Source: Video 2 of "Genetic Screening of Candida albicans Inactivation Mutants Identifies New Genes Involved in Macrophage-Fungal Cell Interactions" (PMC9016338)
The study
The authors screen a library of Candida albicans conditional mutants (GRACE library: one copy of a gene deleted, the other under a tetracycline-regulated promoter and shut off with doxycycline). They film each strain with cultured macrophages to look for genes that affect how the two cell types interact.

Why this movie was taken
It is a representative example from the first screen, showing one mutant strain (gene not named) mixed with RAW 264.7 mouse macrophages at about 1 fungal cell to 4 macrophages, in a 96-well plate at 37°C and 5% CO2. Fungal cells were stained before mixing with Calcofluor White, a cell-wall dye (blue, DAPI channel); macrophages are seen only in transmitted light (grey). Single panel, wide-field, 40X objective. The methods give one image every 5 min for 4 h, which fits the 49 frames; no clock or scale bar is visible in the supplied frames.

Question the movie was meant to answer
How do the shape and growth of the fungal cells change over time, if at all, and do macrophages take them up, and when?

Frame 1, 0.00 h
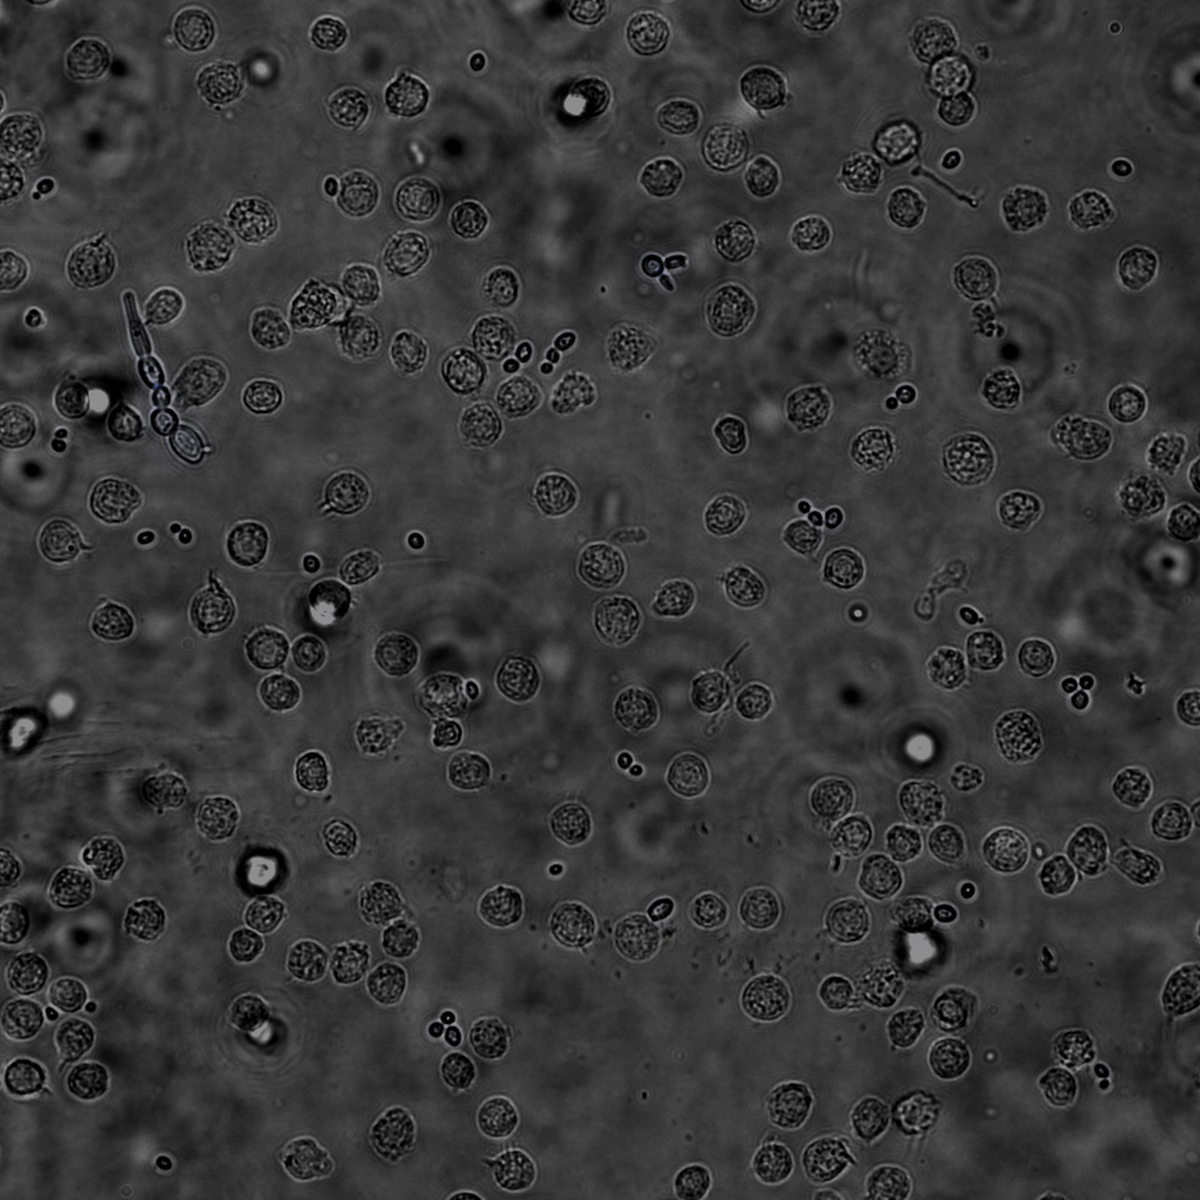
Two cell types share this well: Candida albicans, a fungus that switches between budding yeast and elongated hyphae, and RAW 264.7 macrophages, which engulf it. In other work, macrophage receptors such as Dectin-1 recognise fungal wall sugars and drive actin-based engulfment, while serum, 37°C and CO2 push wild-type yeast to send out germ tubes within about an hour, which can stretch and rupture the phagocyte. The experiment asks whether losing this mutant's unnamed gene alters that growth or the uptake. Calcofluor White binds wall chitin and was applied before mixing, so wall made later should be largely unlabelled.

At the start, nearly all the fungus is in yeast form: small, smooth ovals, alone, budding or in clusters of two to four, with no germ tubes evident on them. One exception is a chain of elongated cells pinched at their junctions, resembling a pseudohypha that predates mixing. Calcofluor is visible mainly on this chain and one small cluster, so absent signal cannot be used to rule out fungus. The larger, granular macrophages are mostly rounded, with a few short protrusions, probably because they have only recently settled. Several yeast touch macrophages, but one frame cannot separate contact from engulfment.

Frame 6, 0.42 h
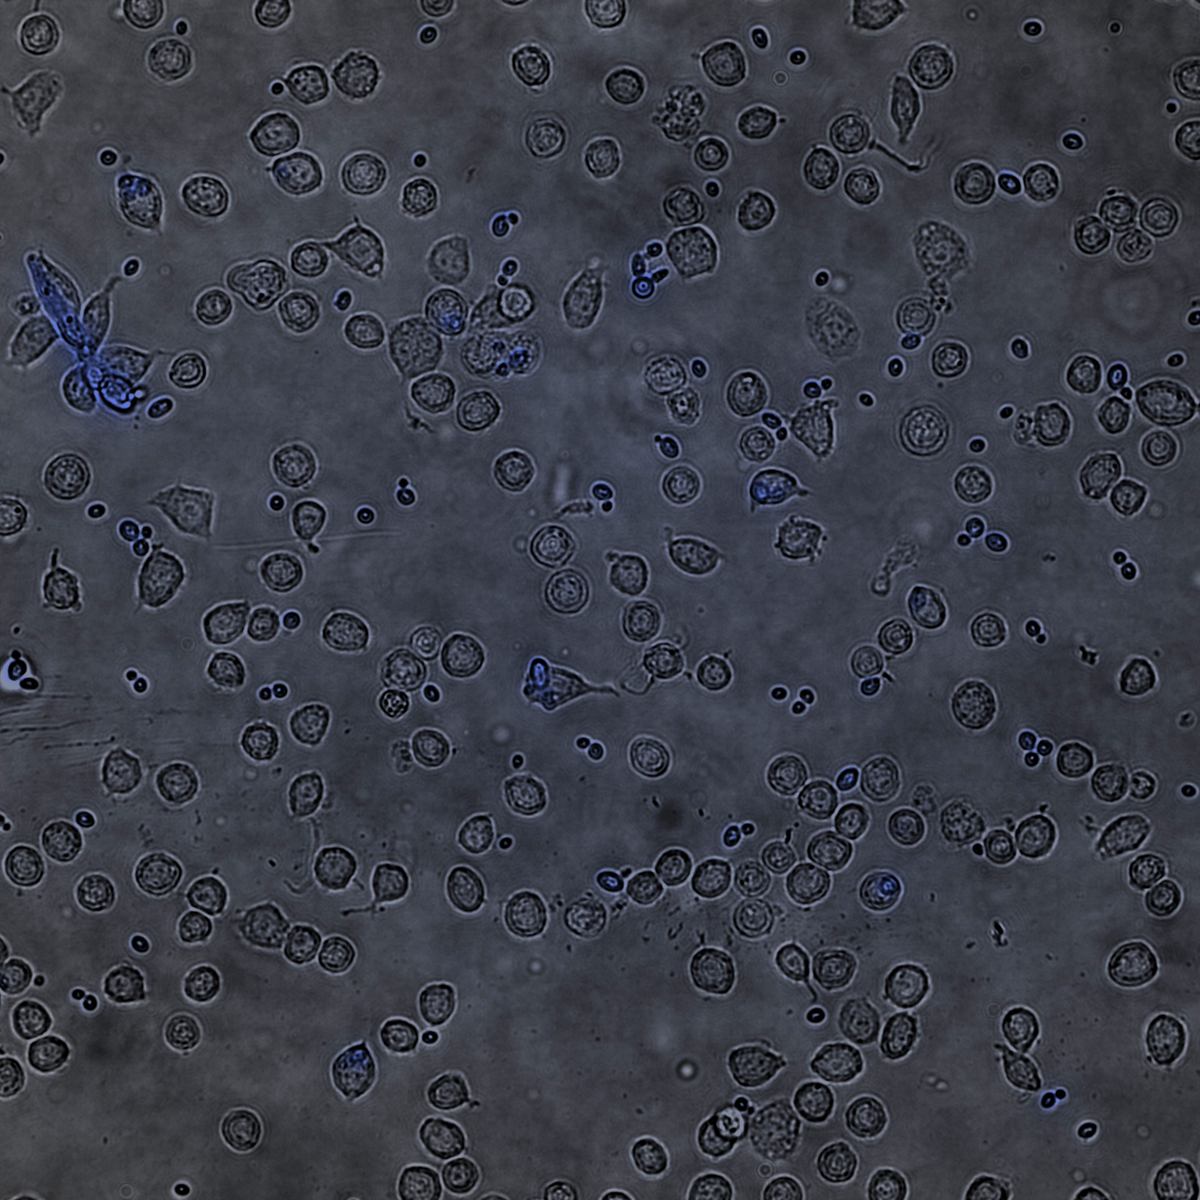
The macrophages are finding and taking up the fungus, which still grows as yeast. Calcofluor-labelled cells now lie within the outlines of several scattered macrophages, the first by about 0.17 h. Widefield imaging cannot exclude yeast lying above or below a cell, but signal that stays within the same outlines favours uptake. Near the field's centre, a macrophage advances onto a yeast group with its tail trailing behind, and by 0.42 h its front holds labelled cells while one still projects. This probably reflects receptor-triggered actin assembly around the wall.

Several macrophages have gathered along the pseudohypha-like chain and stretched against it. It is much longer than any one of them, so they may be sharing an incomplete engulfment.

Many yeast remain free, without clear germ tubes, though 25 minutes is too early to call that a defect. Calcofluor appeared across the field within one interval as the background rose, so the earlier weak signal reflected imaging, not poor staining.

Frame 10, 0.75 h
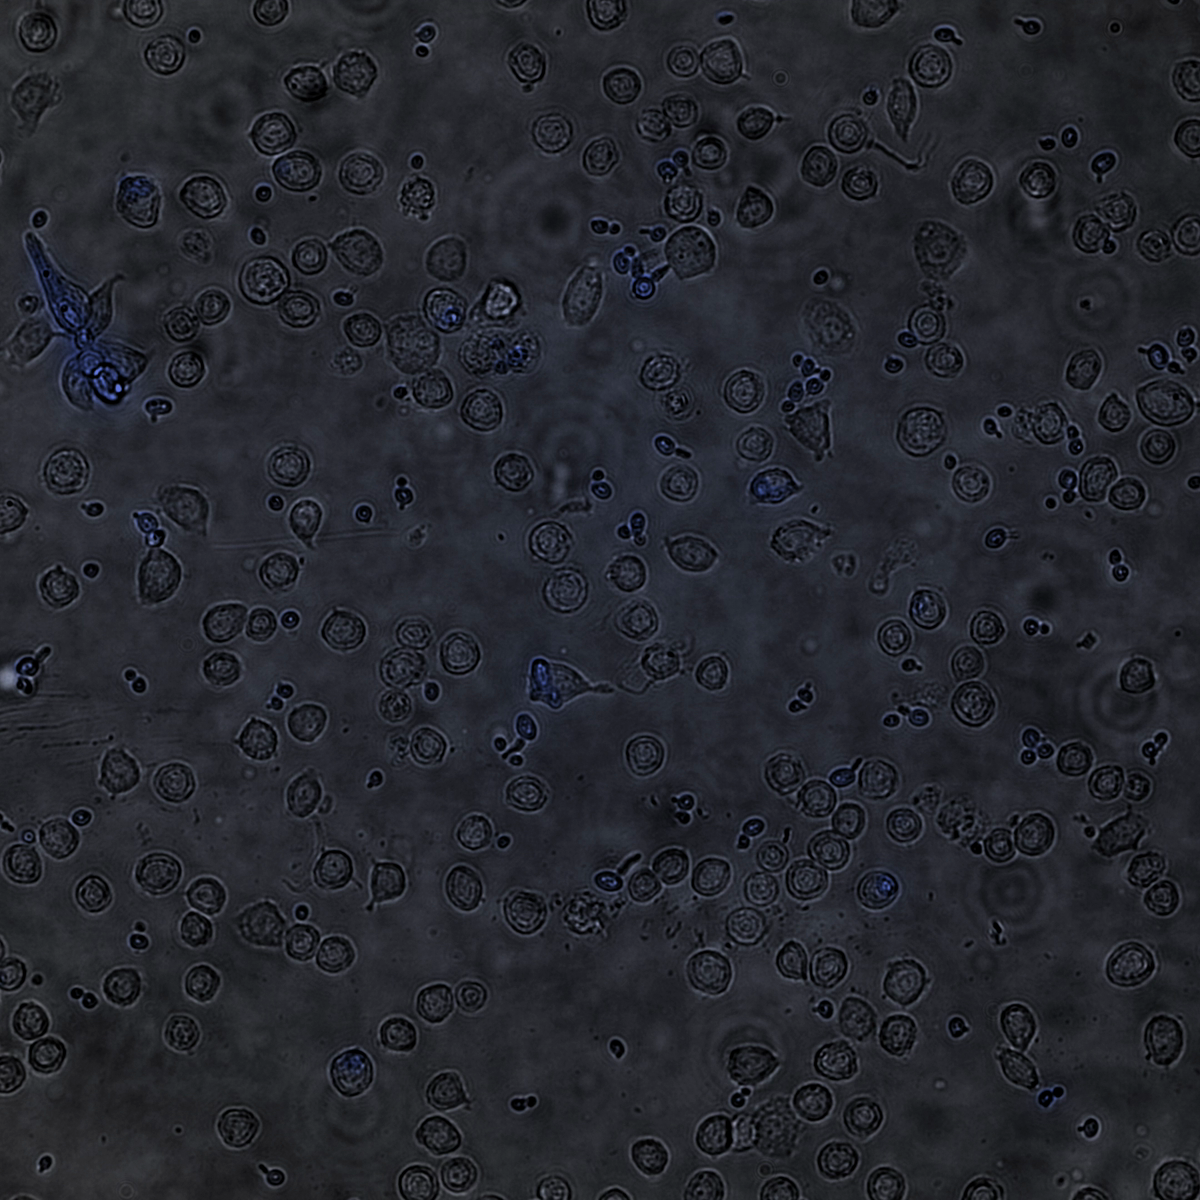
Some of the fungus is leaving pure yeast growth. By 0.75 h a minority of free cells, including one beside a macrophage row below the field's centre and one at the edge of the field, bear a narrow extension that was short or absent at 0.42 h. These extensions carry much less Calcofluor than the mother cells, as expected of wall made after staining. They are probably early germ tubes, although an elongated bud cannot yet be excluded. Many other cells remain oval or budding, so the response is uneven.

Uptake is advancing slowly. Labelled fungus stays inside the same macrophages, strengthening the case for engulfment, while most free yeast, even those touching macrophages, remain outside. The long chain is still shared by stretched macrophages.

The macrophages are also still proliferating. In the upper middle, a large rounded cell that was blebbing at 0.42 h has become two smooth cells of similar size by 0.58 h, as expected of a completed division. In the lower right, another granular cell pinches into two blebbing lobes at 0.50 h, but by 0.67 h they have come back together. That could be a division that failed or a disturbed cortex. Neither cell contains obvious labelled fungus or is pierced by a hypha.

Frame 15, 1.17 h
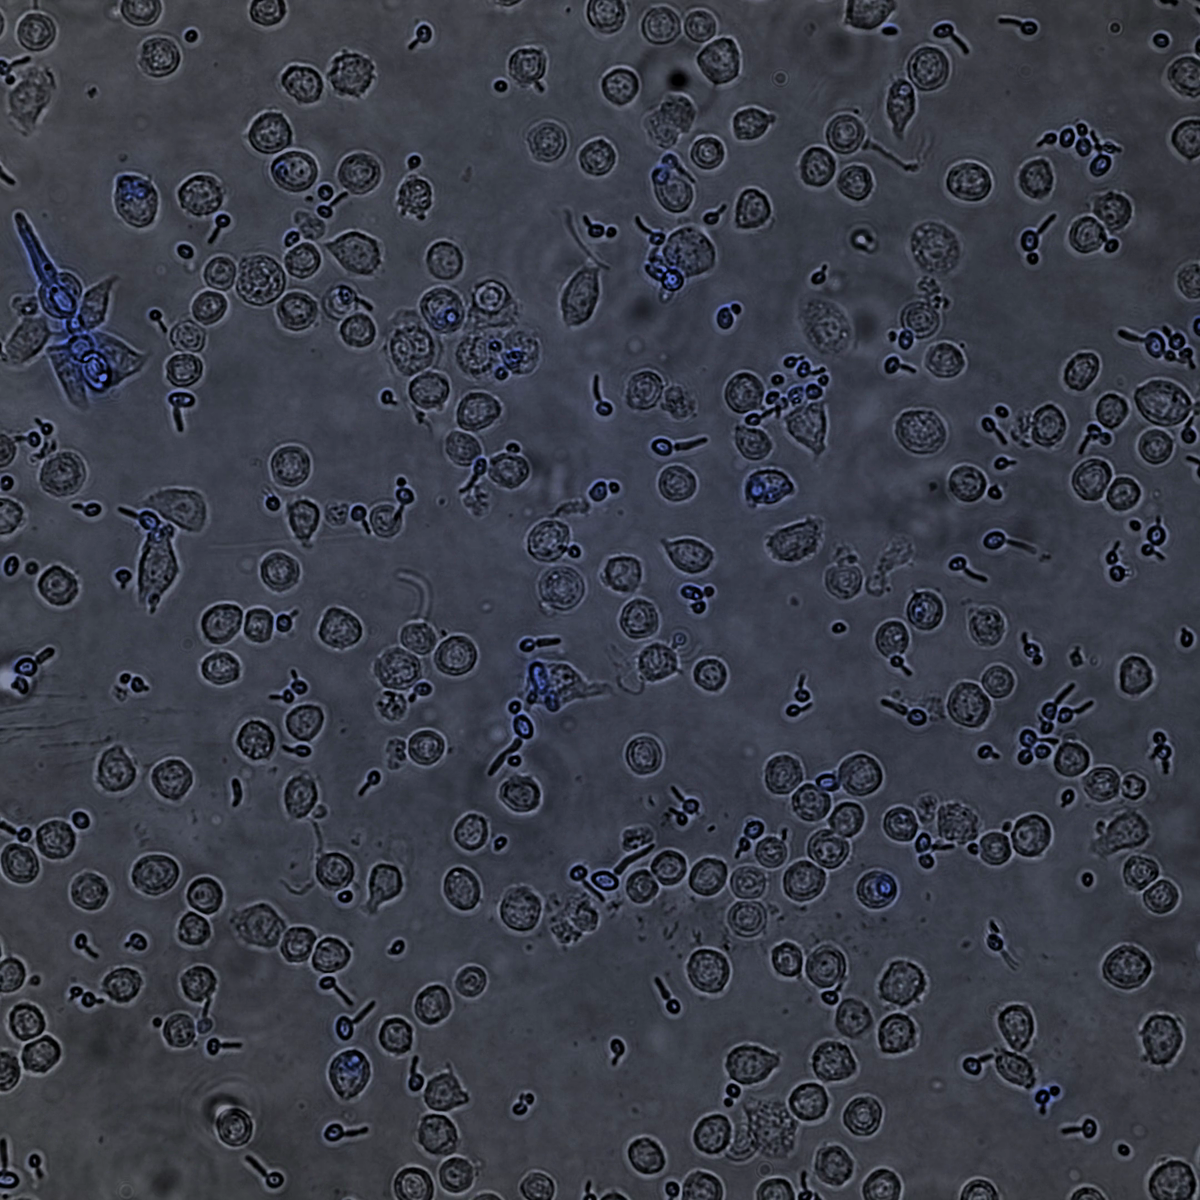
Most of the free fungus has now switched to polarised growth, so losing this gene does not block germ-tube initiation. Cells that were oval or budding at 0.75 h bear narrow, nearly parallel-sided tubes, many one to three mother-cell lengths long. Their steady elongation favours true germ tubes over the elongated buds I could not exclude earlier. In wild-type C. albicans, an apical Spitzenkörper and actin cables focus vesicle delivery at the tip. The same machinery probably acts here, since the tubes stay much dimmer in Calcofluor than the mothers. A few cells remain ovals or buds.

Uptake lags behind this growth. Above the field's centre, one macrophage stretches onto a neighbouring labelled group between 1.00 and 1.17 h, and labelled fungus now lies within its leading end. The macrophage just below still holds a group only partly, with a tube projecting. Beside the macrophage row below centre, the tube seen at 0.75 h disappears into the neighbouring macrophage at about 1.00 h, and that cell bulges toward the labelled mother, which stays outside. This looks like engulfment that starts at the hyphal tip.

Fungus inside earlier-loaded macrophages shows no clear tubes emerging. Confinement may be slowing it, but overlying cell texture could hide short ones.

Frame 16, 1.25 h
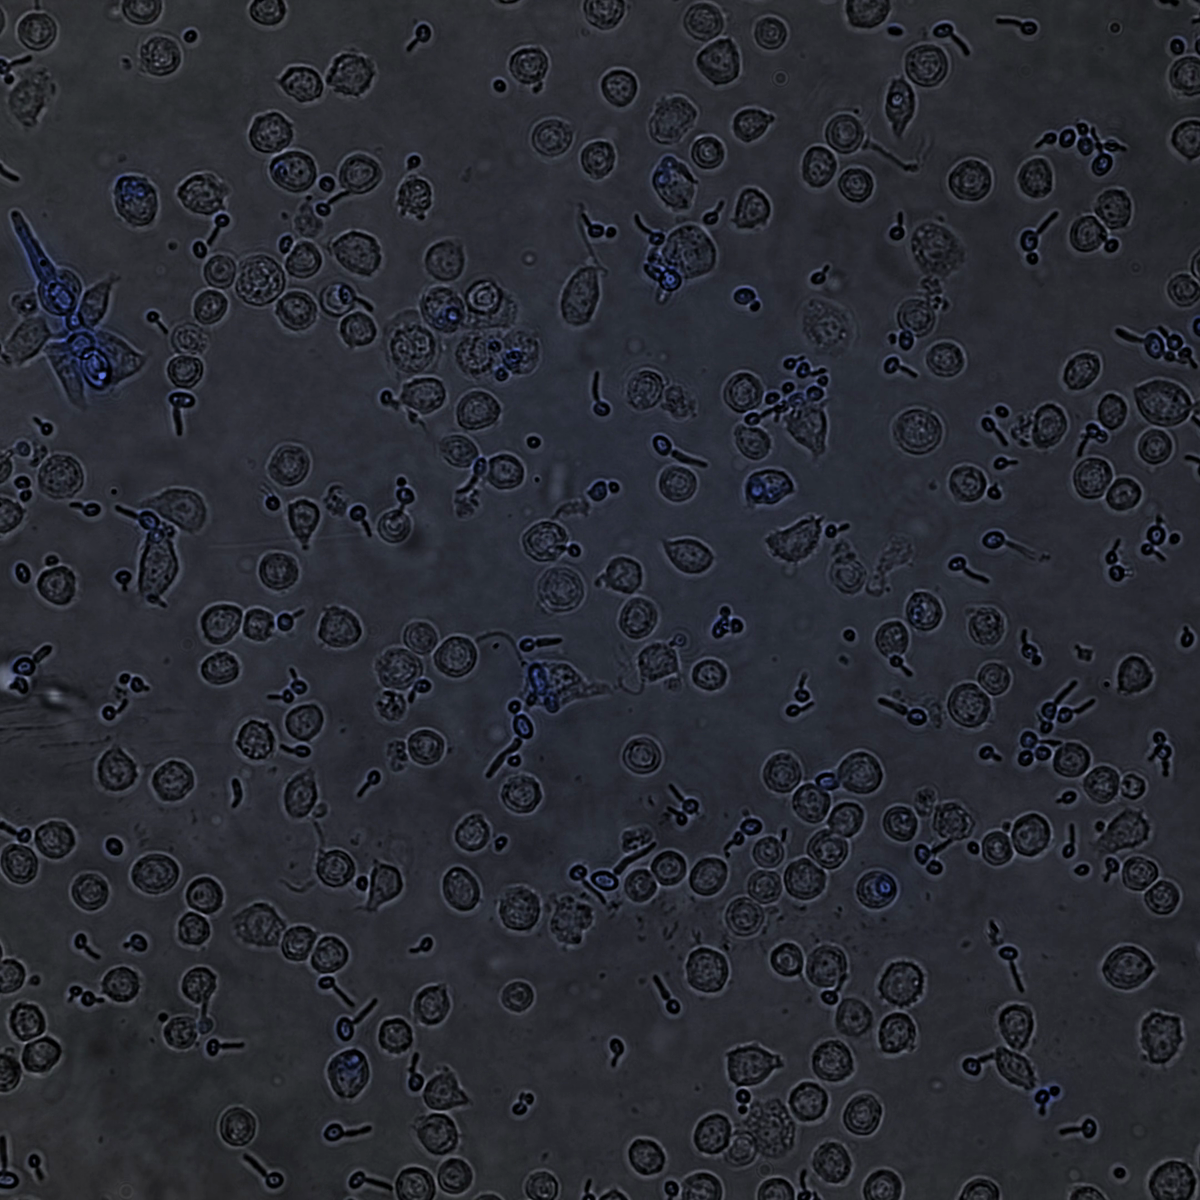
One macrophage appears to finish an engulfment in this interval. Above the field's centre, the cell that reached a labelled group by 1.17 h still had a fungal cell bulging from its leading end and a tube along its flank. By 1.25 h that bulge has largely merged into the macrophage's outline, with Calcofluor inside. Actin-driven membrane has probably closed around the group, although widefield imaging cannot prove the phagosome is sealed. The neighbour just below has not progressed: fungus and a tube still project from it, perhaps because a bulky, germinating group is harder to enclose.

Right of centre, another macrophage flattens into a crescent with a ragged edge beside a short-tubed cell not seen there at 1.17 h. It may be responding to it, but there is no uptake yet.

Some cells are still settling into focus, so free fungal counts partly reflect arrivals. Germ tubes lengthen only slightly in five minutes, and some swing around, showing that those cells are loosely attached.

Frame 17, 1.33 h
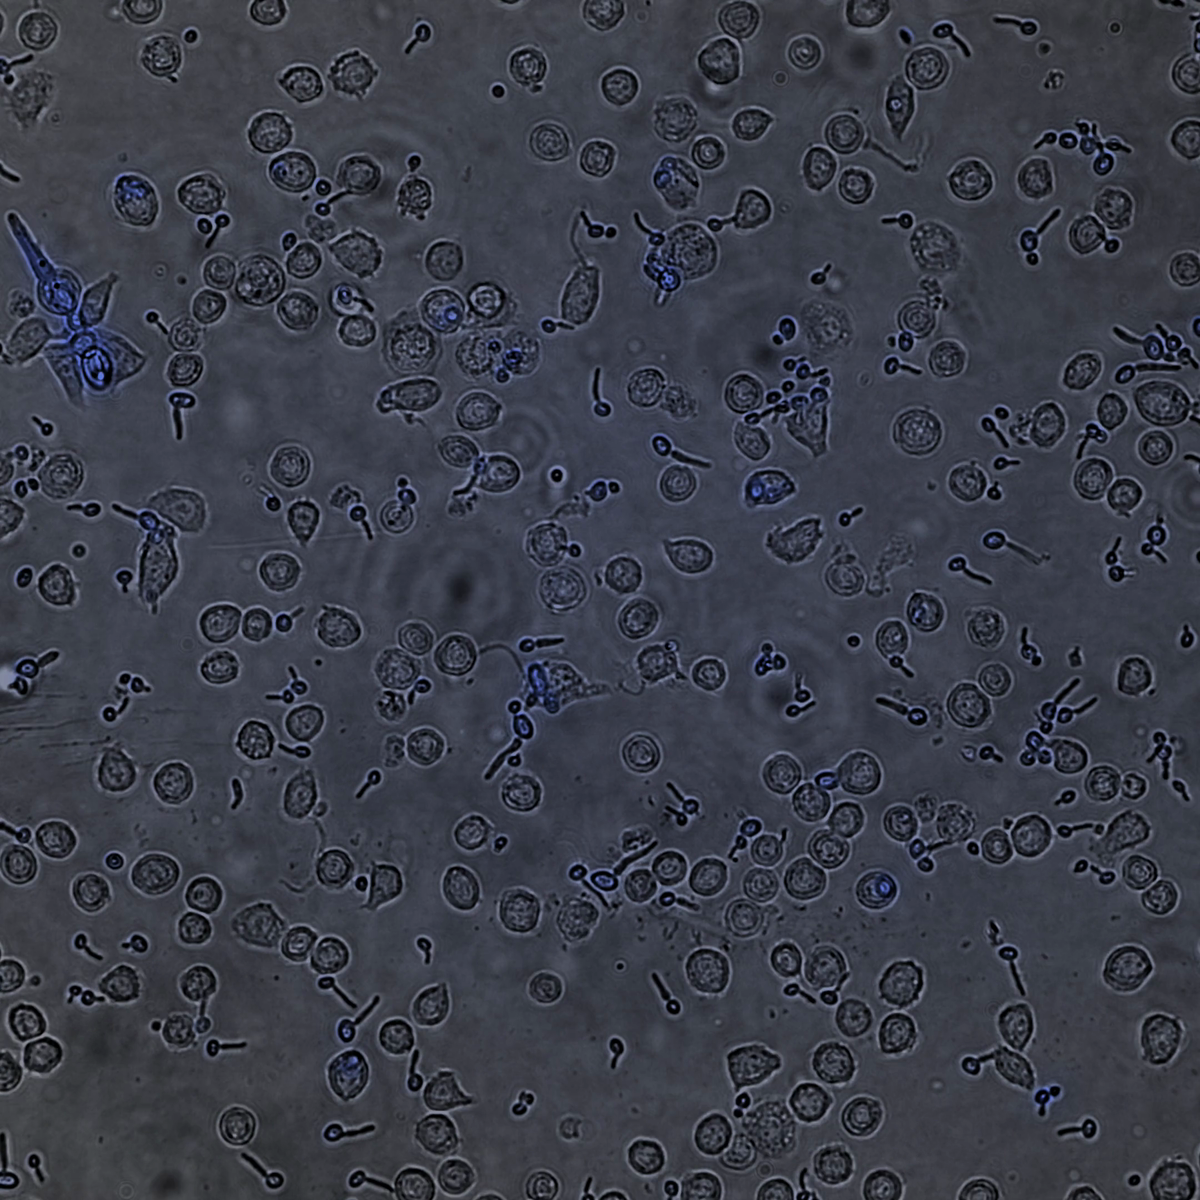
Another macrophage begins engulfing fungus, showing how quickly uptake can follow contact. Left of the field's centre, a macrophage had a small fungal group against its side at 1.25 h. By 1.33 h it has stretched into an oval whose leading end surrounds much of that group. Local actin assembly and membrane extension, probably triggered by receptors binding the wall, would explain this directed reshaping, but closure is not resolved. Just below and to its right, a neighbour becomes slightly teardrop-shaped against a tubed cell, perhaps an earlier stage of the same response.

Contact does not always lead to uptake. The short-tubed cell beside the crescent-shaped macrophage now lies farther away, which weakens my suggestion that the macrophage was responding to it. The group above the field's centre still projects from its macrophage.

Germ tubes barely lengthen in five minutes. Several tubed cells shift or newly appear beside macrophages, so loose cells drifting and settling probably still create many of these encounters.

